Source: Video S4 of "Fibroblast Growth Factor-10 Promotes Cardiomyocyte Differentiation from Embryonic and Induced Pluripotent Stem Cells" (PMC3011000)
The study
The authors grow mouse embryonic stem (ES) cells as embryoid bodies, starting in hanging drops and then in suspension, and test how fibroblast growth factors, their receptors and inhibitors bear on differentiation into cardiomyocytes. The ES cells (CGR8 line) stably carry EGFP driven by the cardiac-specific α-myosin heavy chain promoter, so EGFP reports cells that have switched on this cardiac gene.

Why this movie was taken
It is one of four real-time recordings of embryoid bodies: untreated control in bright field and fluorescence, and treated with 100 ng/ml FGF-10 in bright field and fluorescence. This one is the treated, fluorescence recording. Single panel, shown in greyscale; no labels, clock or scale bar. Frame interval, magnification and day of differentiation are not stated. The caption and file order identify the movie, but from the frames alone it is not obvious that the signal is EGFP fluorescence rather than transmitted light.

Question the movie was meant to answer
Do the cells in FGF-10-treated embryoid bodies move, and if so, how is any movement arranged in space and time?

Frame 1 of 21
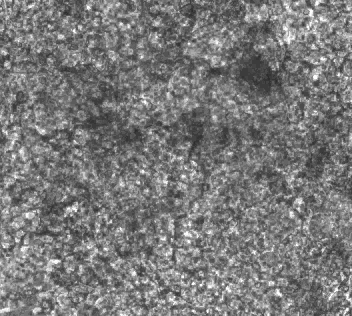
An embryoid body is a packed ball of differentiating ES cells in which cells signal to one another much as in the early embryo. Some leave pluripotency, pass through mesoderm and become cardiomyocytes, which switch on α-myosin heavy chain, a motor protein of the sarcomere; here the same promoter drives EGFP. In other ES-cell cultures, young cardiomyocytes beat without nerves: spontaneous depolarisation lets calcium in, calcium triggers actin–myosin shortening, and gap junctions pass the excitation on, so coupled cells shorten together and drag passive neighbours along. FGF-10, whose main receptor is FGFR2b, with FGFR1b as a second one (PMC6279889), is being tested as a signal affecting this cardiac differentiation. The movie asks whether treated tissue moves, and whether it moves as a unit or cell by cell.

In this first frame the tissue is dense and continuous, with fine grains and small rounded profiles filling the field and one darker patch that may be a thicker or more light-scattering region. The contrast is almost certainly transmitted light, despite the fluorescence caption: the texture matches the untreated bright-field recording, whereas the recording captioned as treated bright field shows discrete bright cells on an empty background, as an EGFP reporter would. The two treated captions were probably exchanged, so brightness here says nothing about α-myosin heavy chain expression and cannot map cardiomyocytes. A single frame cannot show whether the tissue is relaxed, contracted or quiescent; displacement in later frames must decide that.

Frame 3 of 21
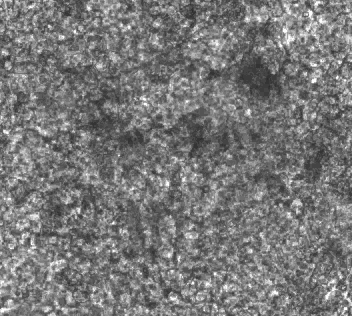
The tissue is deforming unevenly, and the pattern fits a local shortening, probably the pull of coupled cardiomyocytes. Nothing moves appreciably until frame 2, so the whole change falls within a single frame interval. Cell groups on one flank of a region well away from the dark patch have shifted inward by a fraction of a cell cluster's width, and clusters on the opposite flank have moved the other way about half as far. The dark patch and the tissue around it have also been drawn toward this region, nearly as far as the opposite flank; only the tissue farthest from it moves little. Stage drift would carry everything in one direction, so the cells themselves are probably being drawn together. The tissue around the region has shortened by roughly 3% in each in-plane direction on average. Between the flanks the grain has rearranged and narrow dark furrows have appeared, as if the tissue were buckling or cells were tilting out of focus.

Neighbours within each flank keep their arrangement, so they are being carried together rather than crawling independently. I cannot tell active cells from passively dragged ones. One displacement is not a beat: relaxation back toward the starting arrangement would support contraction, whereas continued one-way movement would favour slow remodelling.

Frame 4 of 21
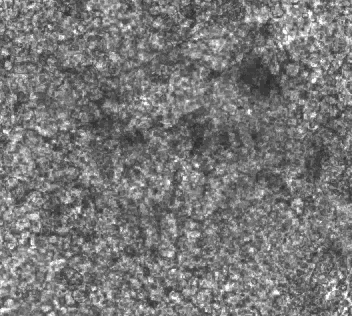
The tissue is still mostly contracted, but one part is loosening slightly, as expected if shortened cells there were beginning to relax. Between the flanks and on the opposite flank, cell clusters have shifted back outward by much less than a cluster's width, while those on the flank that moved farthest have hardly moved, so the gap between the two groups has widened. Several of the narrow furrows are shallower, but at least one persists, and on average nearly nine-tenths of the inward displacement remains. The tissue around the dark patch has not begun to return and has even edged a little farther inward. The regions are therefore out of step, which again argues against stage drift. The cells nearest the convergence region may simply relax first, or the pull may reach the dark-patch tissue late, through delayed activation or slow mechanical transmission.

If this is contraction, the underlying step would be calcium removal from the cytoplasm, which lets actin–myosin cross-bridges detach so that stretched neighbours pull the tissue back. That is inference: calcium is not visible here. The local outward shift weakens the case for steady one-way remodelling, but only a fuller return followed by another inward pull would establish rhythmic beating.

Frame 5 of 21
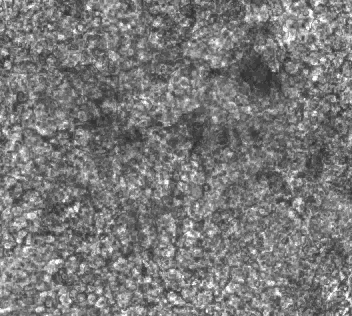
The contracted tissue now lengthens in earnest, as expected if shortened cells are relaxing and their stretched neighbours are recoiling: about 70% of the inward displacement has been undone, most of it in this one interval. On one flank, recognisable cell clusters have shifted outward by roughly half a cluster's width or less and kept their order, so the tissue is moving as a linked sheet. The opposite flank also moves outward, in the other direction and less far. The dark patch and the tissue around it, which were still held inward a frame earlier, now slide back toward their starting place. The return therefore involves all the tissue that was pulled in.

Rounded cell outlines have sharpened on the moving flank, so these cells have probably also risen or sunk relative to the focal plane; in transmitted light such a change says nothing about EGFP. A dark furrow remains beside the convergence region, but it was already there before the shortening, so it looks like a standing boundary in the tissue rather than an unrecovered fold.

The opposed return of several regions toward their earlier positions strongly favours recoil after shortening over slow spreading or remodelling. A renewed inward pull is still needed to show rhythmic beating.

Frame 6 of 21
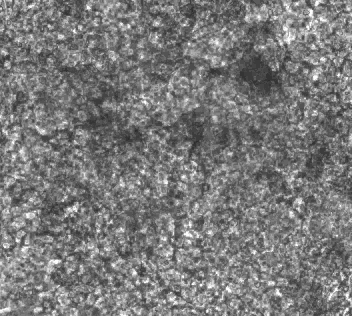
The tissue that shortened is completing its relaxation, and the movement remains collective. On the same flank, many cell groups have crept a little further outward, by only a small fraction of a cluster's width, keeping their order. Clusters just across the neighbouring furrow travel the same way by a similar amount, and the tissue around the dark patch also finishes most of its return. Only about a tenth of the original inward displacement remains, so the tissue has nearly regained its resting shape.

The furrow beside the convergence region again looks as it did before the shortening. Cells on both sides of it move together, so there is no sign of a tear or of recoiling cells drawing away from an anchored neighbour. The grain between the flanks has regained most of its sharpness and brightness, so cells that tilted or shifted in depth have largely come back to the focal plane.

The last step is much smaller than the one before it, so the recoil slows as it nears rest. That fits elastic tissue returning to its resting length as cross-bridges detach, probably with some viscous drag; slow spreading would not be expected to stop at the starting arrangement. There is no renewed inward pull yet, so rhythmic beating is still unproven.

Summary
Some cells in this FGF-10-treated embryoid body probably have become coupled cardiomyocytes that shorten on their own and pull the surrounding tissue. The movie holds two contraction–relaxation cycles (the frame interval is unknown). The tissue is at rest in frames 1–2, then by frame 3 cell clusters converge on one region from opposite flanks and from around the dark patch, shortening the tissue there by about 3% in each in-plane direction. The contraction is largely held at frame 4, mostly undone by frame 5, and about nine-tenths undone by frame 6. A weak tail fades by about frame 9, and the tissue then rests until frame 13. A second pull is half-made at frame 14, peaks at frame 15 with nearly the same pattern, and recoils through frames 16–21.

This repeated return to the same arrangement rules out slow spreading or remodelling as the main cause. The sharp junction of frame 6 is already present in frame 1, so it is not a new tear. Tissue near the dark patch moves substantially; only the most distant tissue moves little. The calcium and cross-bridge steps are inferred from other cardiac work. The frames are almost certainly transmitted light, with the two treated captions exchanged, so brightness does not identify which cells express EGFP.

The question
Yes, the tissue moves, and it does so as a connected sheet: neighbours keep their order while several regions converge on a common one, and displacement fades toward the most distant tissue. In time, it makes brief beats separated by rest, with onsets about 11 frames apart (frames 3 and 14). Two beats give only one interval, so regularity is unproven, and rate in seconds is unknown. The companion recording captioned as treated bright field, whose contrast is clearly fluorescence, shows five contractions every three to four frames, a more regular train. The untreated bright-field recording shows no displacement, but it has only 13 frames and could miss a beat; the untreated fluorescence recording shows two small, local twitches. Beating therefore occurs without added FGF-10. The treated bodies move more tissue, but these single recordings, without known scale or frame interval, cannot show that FGF-10 caused the difference.

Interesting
1. The regions are out of step in both beats. On the flank nearest the convergence region, part of the tissue has loosened by frame 4 while the dark-patch tissue is still fully drawn in. At frame 14 that flank is half or more of the way to its peak while the dark-patch tissue has made only about a tenth to a quarter of its excursion. I am fairly sure of the lag; excitation may spread from a local pacemaker, or the pull may travel slowly through soft tissue. Fast calcium imaging with displacement mapping would separate these.

2. Shortening is quick, falling within about two frame intervals, whereas recoil is mostly done in two and then trails for several more. The slow tail could reflect immature calcium removal or viscous passive tissue. Confidence in the shape is moderate and in the cause low, because the interval is unknown. Faster imaging of calcium and displacement, with SERCA inhibited, would test this.

3. The grain between the flanks blurs and darkens at each peak (frames 3–4 and 15) and recovers with relaxation. The contraction probably also tilts or lifts cells, so the active cells may lie at another depth. Confidence is moderate. Fast volumetric imaging of EGFP with a membrane marker could test this and show whether the EGFP-positive cells are the ones that shorten.

